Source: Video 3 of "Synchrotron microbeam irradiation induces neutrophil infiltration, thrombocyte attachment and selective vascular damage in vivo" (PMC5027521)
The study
The authors partly amputate the zebrafish caudal fin, let it regrow for 5-7 days so that mature and regenerating (immature) tissue lie side by side, then cross both with a single synchrotron X-ray beam (5000 Gy, 25-800 µm wide) and compare the effects of beam width on vessels and tissue.

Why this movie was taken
It is probably the example of blood perfusion after a 100 µm wide beam, about 6 h after irradiation; the caption gives no details, so beam width and time point are unsure. The fish is anaesthetised Tg(fli1a:eGFP)y1, in which endothelial cells and a subpopulation of blood cells are fluorescent. The view is a single greyscale panel, probably GFP fluorescence on a stereomicroscope. The caudal fin contains bony fin rays, each with an artery and veins. The beam path, and which part is mature or immature, are not labelled. The printed clock runs from 0 to about 5.4 s; scale bar 500 µm.

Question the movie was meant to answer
Does blood move through the vessels of the fin rays and across the beam path after irradiation, and does this differ between parts of the fin?

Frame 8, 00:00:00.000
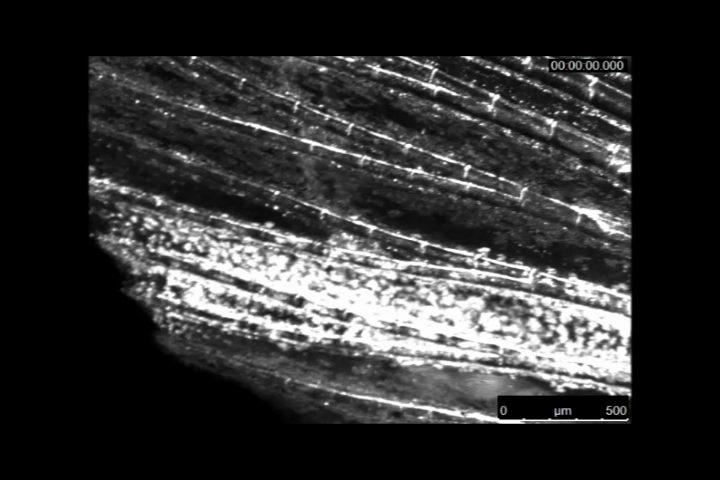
This is a living zebrafish caudal fin, in which segmented bony rays support thin skin and soft tissue. Bright, regularly spaced joints divide the rays into segments roughly 200 µm long. Pairs of rays appear to converge on one side, as at a fork; because rays normally branch toward the fin tip, the body probably lies to the right.

Normally, each ray's artery carries blood toward the tip and veins return it, with smaller vessels linking them. Endothelial cells and some blood cells carry GFP, but the long bright lines coincide with jointed ray edges, so they cannot be read simply as vessels. The intensely bright mosaic of cells is probably a pigment-cell stripe that reflects light or autofluoresces, and it could mask vessels there.

The experiment asks whether blood still crosses the beam path, and whether young, regenerating vessels fail where mature ones survive. In other work, immature vessels are often more sensitive to such narrow beams.

The rays look continuous at this scale, with no obvious gap. A faint pale strip crosses several rays and might be the beam path or the old amputation plane, but neither is marked. Intact structure does not establish perfusion; that requires seeing blood cells move.

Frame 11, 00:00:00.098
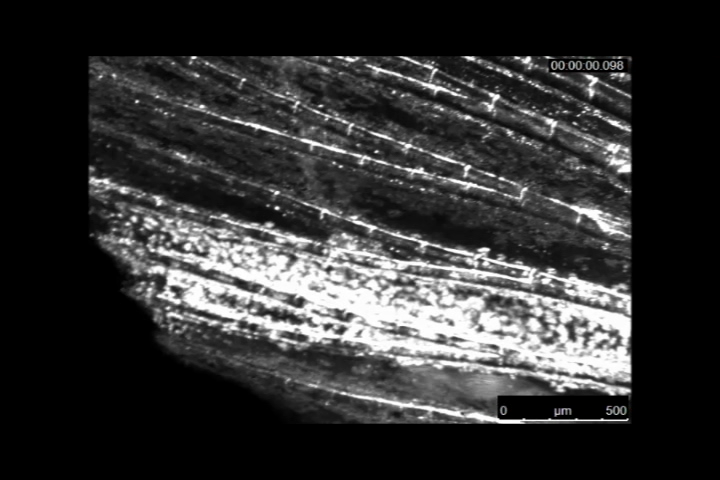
Blood is moving along the fin rays in two opposite directions at once, as arterial supply and venous return should. Over this tenth of a second the ray joints stay fixed, while small bright spots beside the rays advance along their rows. These are best read as blood cells, either GFP-positive or scattering light, inside ray vessels.

In the larger rows the spots shift about 4-12 µm toward the presumed body, or roughly 40-120 µm/s. In a narrower row within an upper ray they shift about 20 µm toward the fin tip, roughly 230 µm/s. In other work each ray has one artery inside the bone, flanked by two veins outside it (PMC4275597), so the fast tipward row is probably the artery and the slower rows veins. This supports placing the body on the side where the forked rays join.

The fixed bright lines behave like ray bone or its lining rather than flowing blood. Slow venous movement is also seen beside the lower ray tipward of the pale strip, so perfusion is not confined to the body side.

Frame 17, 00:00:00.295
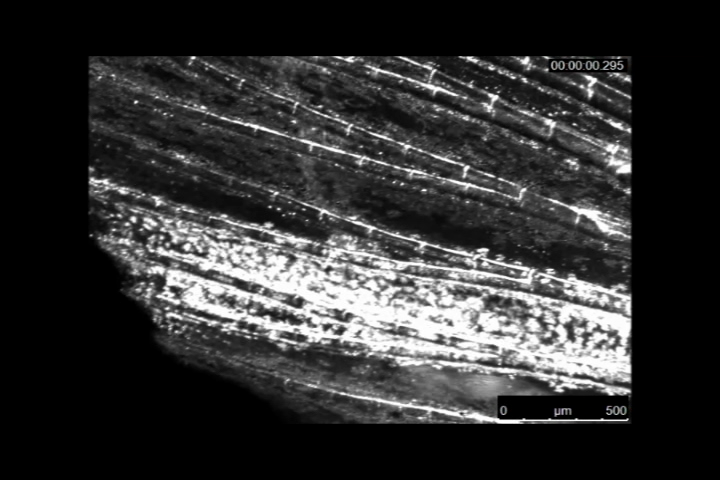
Venous blood keeps returning toward the body on both sides of the pale strip, while arterial blood heads for the fin tip. Over these 0.2 s the spots stay within the same narrow rows and advance along them, as cells confined to vessels would. Cells in the vein beside the uppermost rays travel roughly 90-110 µm/s, and those beside the lower ray only about 50 µm/s. In a narrow row within an upper ray, probably its artery, cells run the other way at about 200 µm/s.

The fin itself shifts by only 2-3 µm, carrying the joints with it, which cannot explain opposite movement in neighbouring rows. A bright ring-like cluster in the soft tissue beside the middle fork keeps its place and is more likely resident cells than flowing blood.

The lower ray's slow movement continues through the strip itself. Its vessels are therefore open there, although no single cell has yet had time to go all the way across.

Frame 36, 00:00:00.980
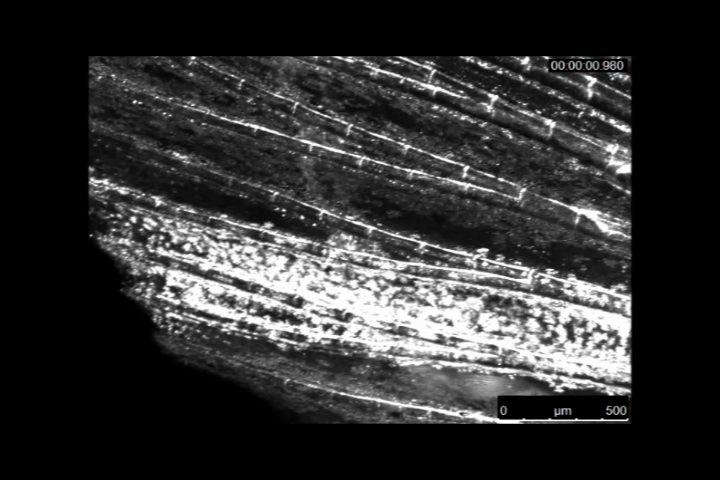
Blood flows continuously in both directions for the whole 0.7 s, and the veins of the lower and middle rays slow for a while. Their cells move at roughly 70 µm/s at first and little more than 40 µm/s by the end, whereas the large vein beside the uppermost rays holds about 120-145 µm/s and arterial cells keep running tipward at more than 200 µm/s. The slowing is therefore local; a change in venous outflow or breathing pressure could cause it, but the frames cannot say.

A short looped vessel links the middle fork to the vein beside the next ray. Its cells run toward the body, turn across the soft tissue and join the larger vein, so this branch drains rather than supplies. Visible cells are sparse in it, but it is open.

Beside the lower ray near the pale strip, most spots creep toward the body, through the strip as well as before it. One bright spot there never moves while its neighbours pass, so it is probably a resident or arrested cell.

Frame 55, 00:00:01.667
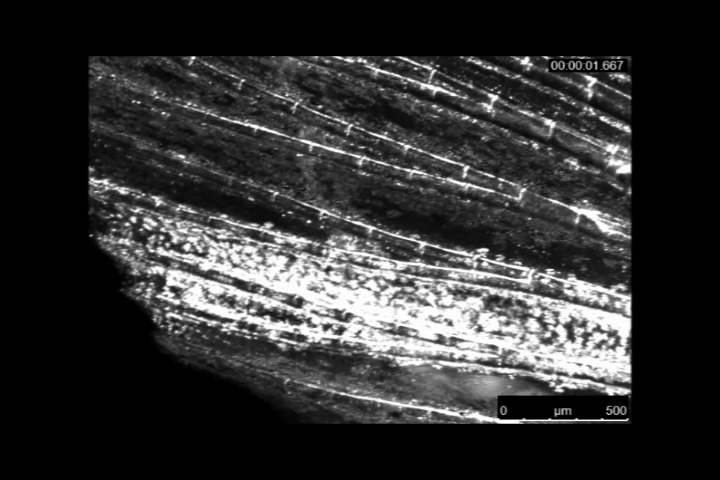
Venous return in the lower and middle rays recovers, from little more than 40 to nearly 60 µm/s, so the earlier slowing was passing rather than a developing block. The large vein beside the uppermost rays keeps its pace, roughly 120-170 µm/s, and arterial cells continue tipward at about 200-300 µm/s.

No vessel pauses. Adult zebrafish hearts beat about 100 times a minute near 24 °C (PMC7219707), so this interval should span about one beat unless anaesthesia slowed the heart. With a picture every 0.1 s a full stop between beats should show; a weak pulse could hide in the scatter of arterial speed. Flow through these small vessels therefore seems fairly steady.

Venous cells pass through the pale strip itself, not only up to it: about 40 µm/s in the lower and middle rays and 90 µm/s beside the uppermost rays. The lower ray's vein runs faster on the body side, at about 95 µm/s. Narrowing, or tributaries joining, could explain that, so it need not be damage.

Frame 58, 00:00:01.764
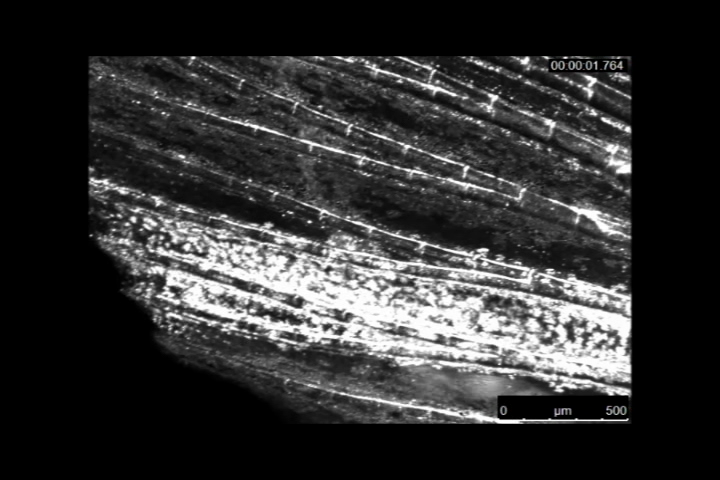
Blood simply keeps flowing; nothing in this tenth of a second marks a refilling. In the vein beside the uppermost rays, cells step about 15 µm toward the body, roughly 150 µm/s, and the vessel holds practically as many visible cells as before. New spots along it are cells that moved up from the tip side, as venous return requires. The ring-like cluster in the nearby soft tissue and the ray joints stay where they were, so they take no part in this traffic.

The narrow arterial rows carry cells the opposite way at about 300 µm/s or a little less. Beside the lower ray, venous cells still creep toward the body on both sides of the pale strip, while one bright spot stays put as they pass and is probably resident or arrested. Supply and return are therefore both active, and an isolated spot appearing or fading inside the fork is better read as a cell passing than as a vessel opening or closing.

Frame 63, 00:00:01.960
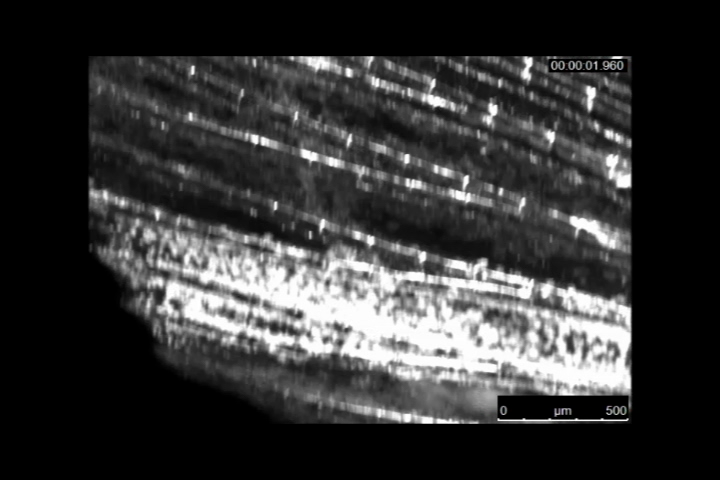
The whole fin jerks sideways, roughly across its rays, while blood goes on flowing within it. The fin is nearly still for the first 0.1 s; by the next, ray joints, pigment-cell stripe and fin edge have shifted together by about 45 µm, and movement during the exposure smears each cell into a short streak.

The rays keep their spacing, and the parts toward tip and body shift by the same amount, so the fin moves as one piece rather than bending or tearing locally. A tail twitch or breathing movement under light anaesthesia could do this, as could a knock to the dish or stage. A heartbeat is an unlikely cause, since earlier shifts were only a few micrometres.

The broad bands along the rays are smeared ray edges, not dilated vessels. Because the smear runs mostly across the rays, slow venous cells can still be placed along them, and they lie a little farther toward the body, as their earlier pace predicts. The fast arterial cells cannot be matched here.

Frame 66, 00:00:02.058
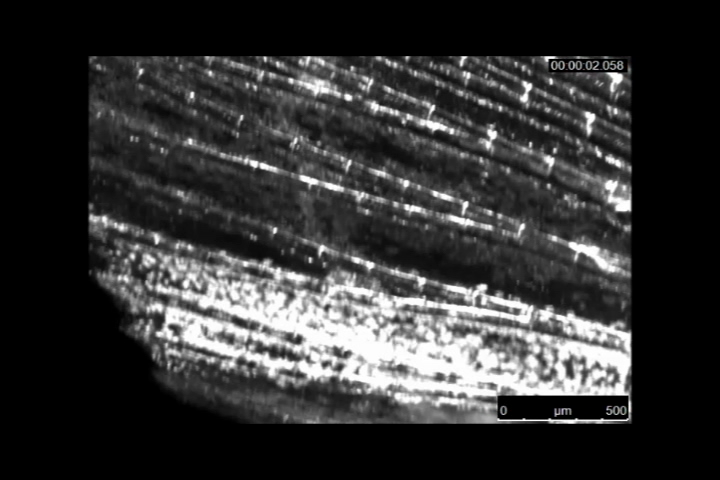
The whole fin is still accelerating sideways, yet venous blood keeps moving inside it. Ray joints, pigment-cell stripe and the ring-like cluster all travel together by about 95 µm toward the pigment-stripe side, roughly twice the previous step.

Muscles at the fin base can spread or close the rays, but here tip-side and body-side parts move equally and the fork angles hardly change. This favours a movement of the whole tail, or of the dish or stage, over separate ray movements; the frames cannot say which.

Spots are visible again in the narrow ray-side rows, including those just tipward of the pale strip. Once the fin's own movement is allowed for, cells in the large vein beside the upper rays still advance toward the body at roughly 160 µm/s and those of the lower ray at about 30 µm/s. The jerk therefore does not visibly arrest venous return. Arterial cells move too fast to match through the smear.

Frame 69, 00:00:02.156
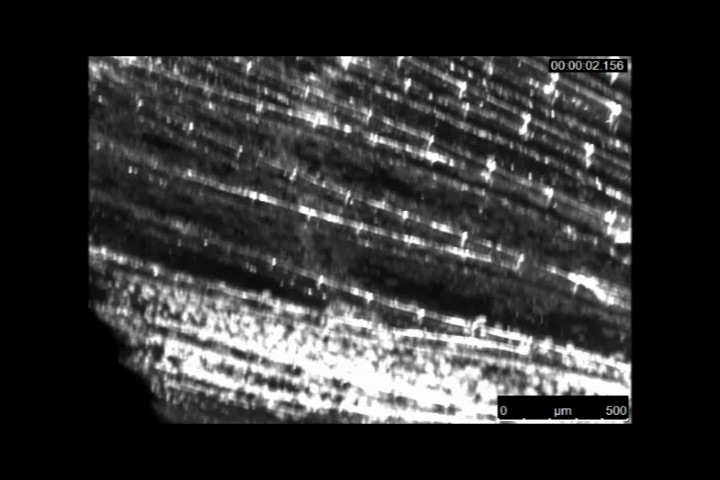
The fin is still being carried as one piece toward the pigment-stripe side. Ray joints, forks and stripe move together by about 120 µm in 0.1 s, the largest step so far. The rays do not fan apart or bend, so a whole-tail movement, or a shift of the dish or stage, still fits better than muscles moving individual rays.

The slow venous cells below the lower ray, just tipward of the pale strip, ride along with the tissue. They keep almost the same spacing because at about 30 µm/s each advances only 3 µm while the fin moves forty times as far. Unchanged spacing over so short a time therefore does not mean stalled blood. Only one bright spot there has held its place against its neighbours through the earlier still period and is a good candidate for a resident or arrested cell.

In the large upper vein cells still advance toward the body relative to the joints, at roughly 150 µm/s, so flow continues during the movement. Smear hides the arterial cells.

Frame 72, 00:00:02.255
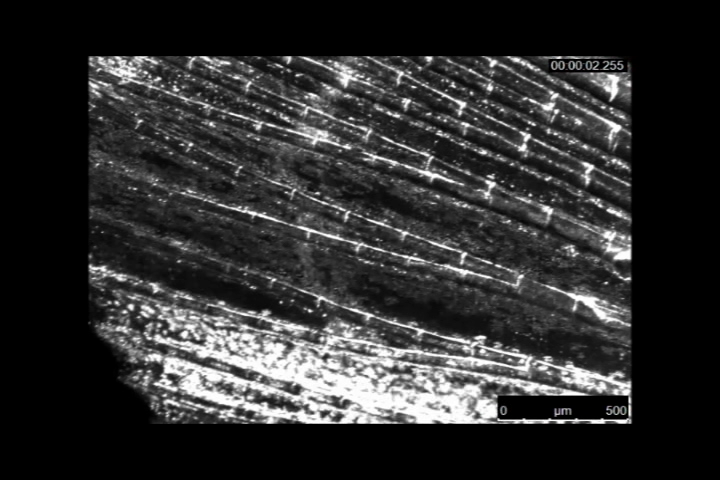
The fin is coming to rest after travelling about 330 µm toward the pigment-stripe side. Ray joints and forks move together by about 70 µm, little more than half the previous step, and the tissue is nearly still by the end. Joint spacing and fork angles are preserved, so the rays were displaced without visible bending, spreading or tearing. A single tail movement that is ending fits, as does a shift of the dish or stage.

The ray edges are thin again, confirming that the broad bands were motion smear. Distinct blood cells fill the rows beside the upper rays on both sides of the pale strip. Relative to the joints, cells in the large upper vein have advanced about 14 µm toward the body and those of the lower ray about 3 µm, close to their pace before the jerk. Circulation was therefore not visibly interrupted. The ring-like cluster has moved exactly with its neighbouring joints, as attached cells should.

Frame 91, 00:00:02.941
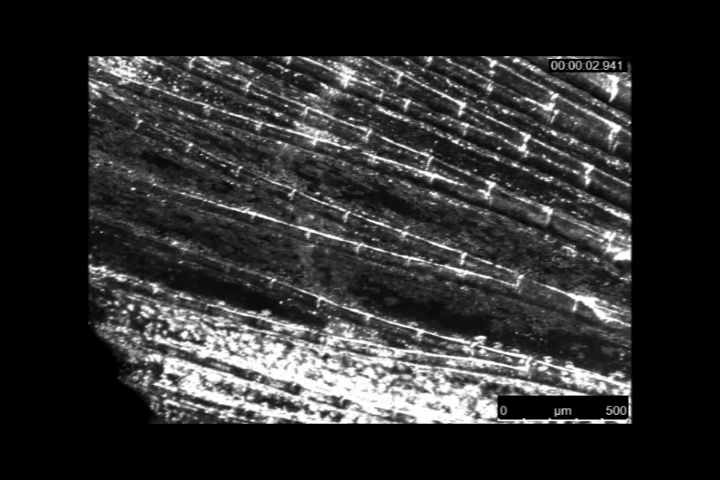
With the fin at rest again, blood circulates in both directions through the rays on both sides of the pale strip. Venous cells stream toward the body: about 70 µm/s tipward of the strip and 75-105 µm/s beyond it in the upper rays, but only 35 µm/s tipward and 80 beyond it in the lower ray. Arterial cells run tipward within the upper rays at about 200 µm/s. Speeds barely change during the 0.7 s, so the jerk did not stop the circulation and no beat-like pause appears.

The rows continue unbroken through the strip. In the vein under one upper ray a cell can be followed for some 60 µm within it, still moving at about 90 µm/s, so blood is passing through the marked tissue rather than stopping at it.

The looped branch beside the middle fork still empties into the neighbouring ray's vein. The ring-like cluster nearby keeps its pattern and brightness, as resident cells would, although a few cells pass beside it. One bright spot by the lower ray again stays still while others creep past.

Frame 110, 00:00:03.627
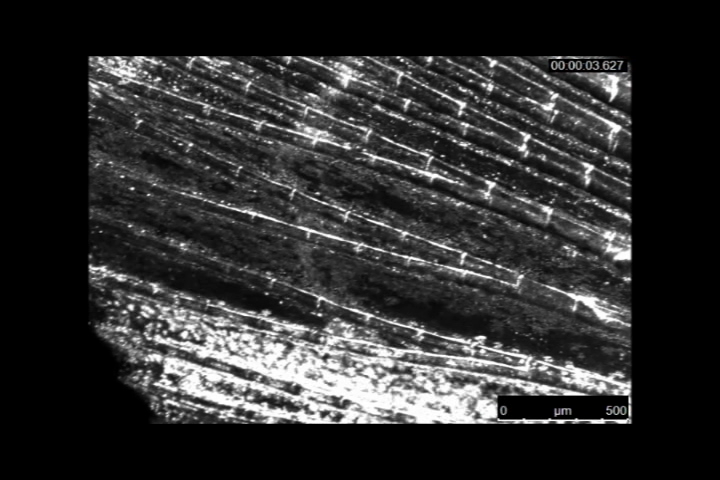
Arterial blood is now seen crossing the pale strip toward the fin tip. Over these 0.7 s the joints hardly move, and a cell inside one upper ray can be followed right through the strip and out on its tip side at about 200 µm/s, with others close behind. Beside it, venous cells come back through the strip at 75-95 µm/s. If the strip is the beam path, which is not marked, these vessels still carry blood across it.

Speeds hold steady throughout, with no shared pause. Veins tend to run faster on the body side of the strip, most clearly in the middle and lower rays, where speed roughly doubles from about 35 to 70-80 µm/s. Tributaries joining on the way back, or a narrower channel, would do this; a wider, sluggish vessel on the tip side is also possible.

The ring-like cluster beside the middle fork keeps the same pattern and brightness, so it is better read as resident cells, with single blood cells passing next to it.

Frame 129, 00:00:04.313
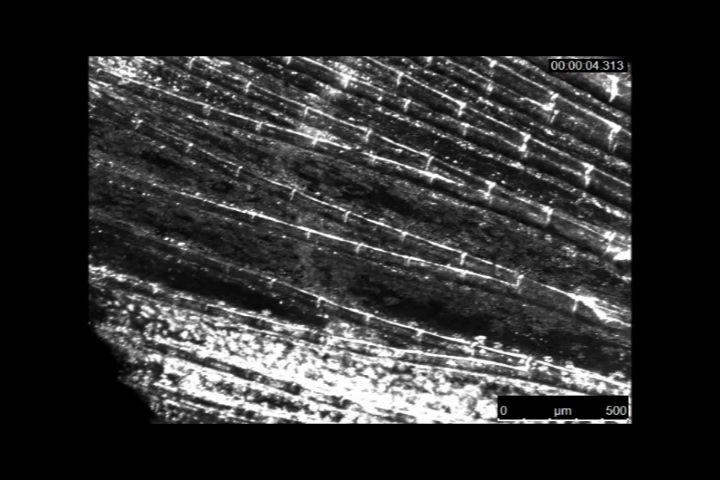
Blood crosses the pale strip in both directions here. Two more arterial cells in an upper ray leave the strip on its tip side at about 200 µm/s. In the vein beside the lower ray a slow cell, creeping at about 37 µm/s, emerges on the body side after a transit of more than three seconds. The lower ray is therefore slow but perfused; its crawling cells are easily mistaken for stalled ones. One bright spot near them really is motionless.

A small branch between two upper rays also shows its role. Its cells creep toward the body at roughly 40 µm/s and merge into the ray-side vein, so it drains into that row rather than feeding from it. Such links let venous blood from neighbouring rays share an outlet.

The larger rows stay evenly populated and steady in speed. The ring-like cluster beside the middle fork keeps its brightness and pattern; it does not fill or empty, which again fits resident cells.

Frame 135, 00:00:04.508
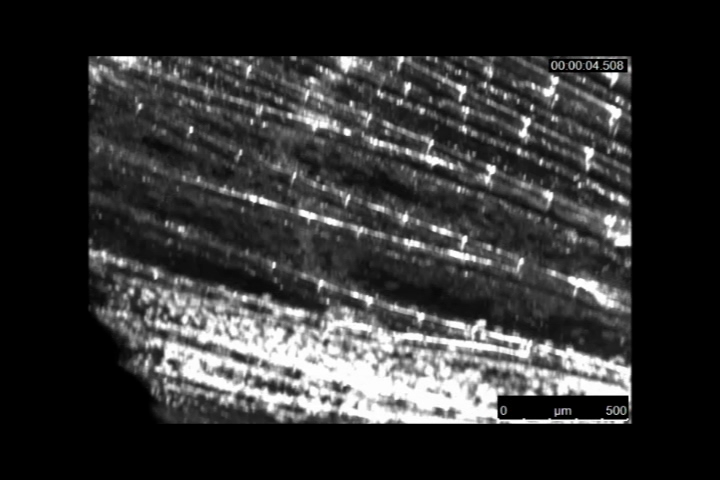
The fish's tail, or the dish holding it, moves a second time, but blood flow inside the fin does not visibly change. For the first 0.1 s the fin shifts only about 3 µm. By the next, ray joints, forks and pigment stripe have moved about 55 µm away from the pigment-stripe side, opposite to the first movement. All parts shift equally, so the fin moves as one piece. Two jerks about 2.5 s apart could be tail twitches, slow breathing movements or knocks to the stage.

Relative to the joints, venous cells beside the upper rays still advance at about 110-155 µm/s toward the body and arterial cells at over 200 µm/s toward the tip; the lower ray's vein creeps on at about 25 µm/s. The ring-like cluster beside the middle fork keeps its pattern while the fin is still, which fits resident cells.

Thickened, broken ray edges are smear across the rays, not vessel changes.

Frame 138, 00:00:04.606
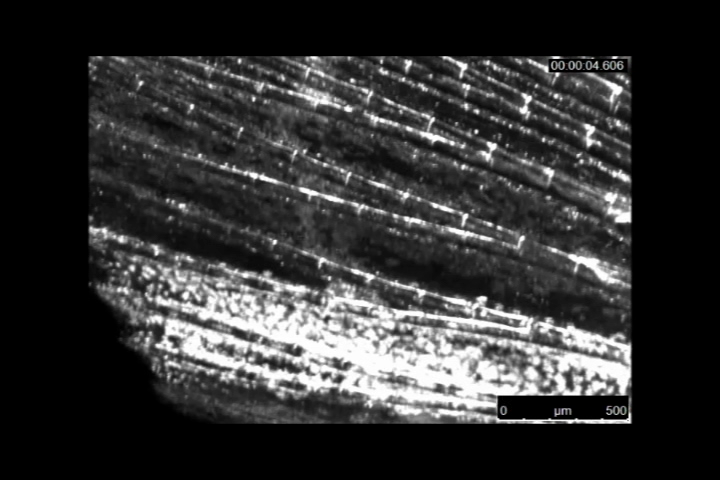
The fin is still being carried as one piece away from the pigment-stripe side. Ray joints, forks and stripe all shift by about 90 µm, more than the previous step. Fork angles and joint spacing are preserved, which again fits movement of the whole tail, dish or stage better than fin muscles acting on single rays. Counting both steps, the fin has recovered a little under half of its first displacement. This could be the tail relaxing back, or someone re-centring the view.

The ray edges remain thick and beaded, so the tissue was still moving during this exposure. Even so, the smear lies mostly across the rays, and blood cells can be followed along them: about 14 µm toward the body in the large upper vein and nearly 20 µm tipward in an upper-ray artery. Both limbs of the circulation therefore keep running while the fin moves. The ring-like cluster beside the middle fork travels with its joint, as attached cells should.

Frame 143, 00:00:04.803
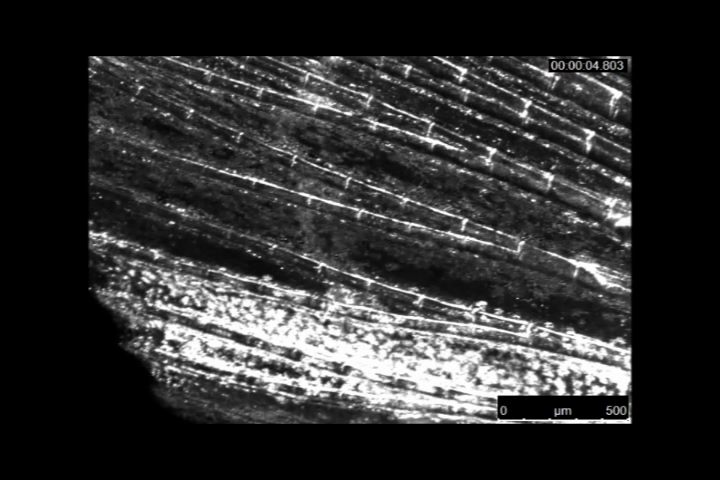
The fin comes to rest after its second jerk, with blood flowing in both directions throughout. Over 0.2 s, ray joints and forks drift about 18 µm back toward the pigment-stripe side, with no clear change in fork angles. This small reversal could be recoil of tail tissue or settling of the dish. Ray edges thin from thick, beaded bands to fine lines as the movement dies away.

Relative to the joints, cells in the large upper vein move toward the body at about 135 µm/s, and arterial cells in an upper ray run tipward at just over 200 µm/s, close to their speeds before the jerk. Beside the lower ray, venous cells near the pale strip still creep bodyward at nearly 40 µm/s. They keep their grouping because each moves only a few micrometres between pictures, so they are slow rather than stalled, apart from one motionless spot.

The ring-like cluster beside the middle fork sharpens in place. Its apparent change of shape here comes from smear clearing, not from cells passing through it.

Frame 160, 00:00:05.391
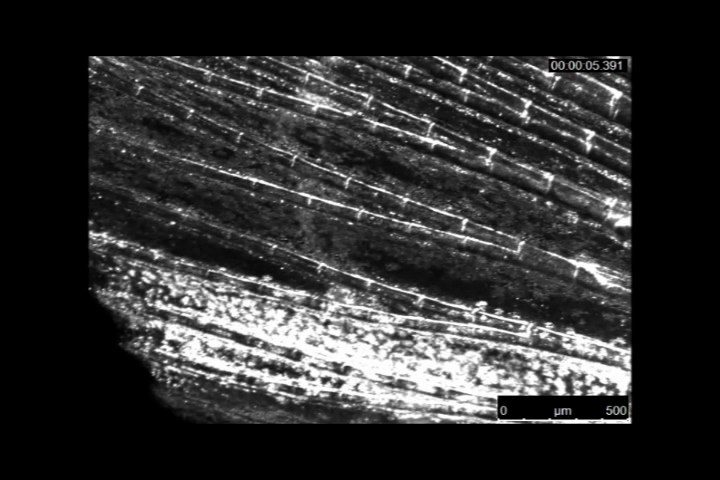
Circulation is unchanged after the second jerk, and blood is still crossing the pale strip. Ray joints stay fixed for 0.6 s while venous cells return toward the body, at about 70 µm/s tipward of the strip and 85-110 µm/s beyond it in the upper rays, and arterial cells run tipward at about 200 µm/s. One arterial cell in an upper ray leaves the strip on its tip side during this interval. The lower ray's vein remains slow, about 35-55 µm/s up to and through the strip and nearer 90 beyond it.

The ring-like cluster beside the middle fork keeps its pattern, so it is most simply resident cells. One bright spot beside the lower ray has stayed still throughout the movie while blood crept past it.

Overall, arterial supply and venous return are both seen on either side of the strip and through it. Whether the strip is the beam path, and which tissue is regenerating, remain unmarked, so a mature-immature difference cannot be established.

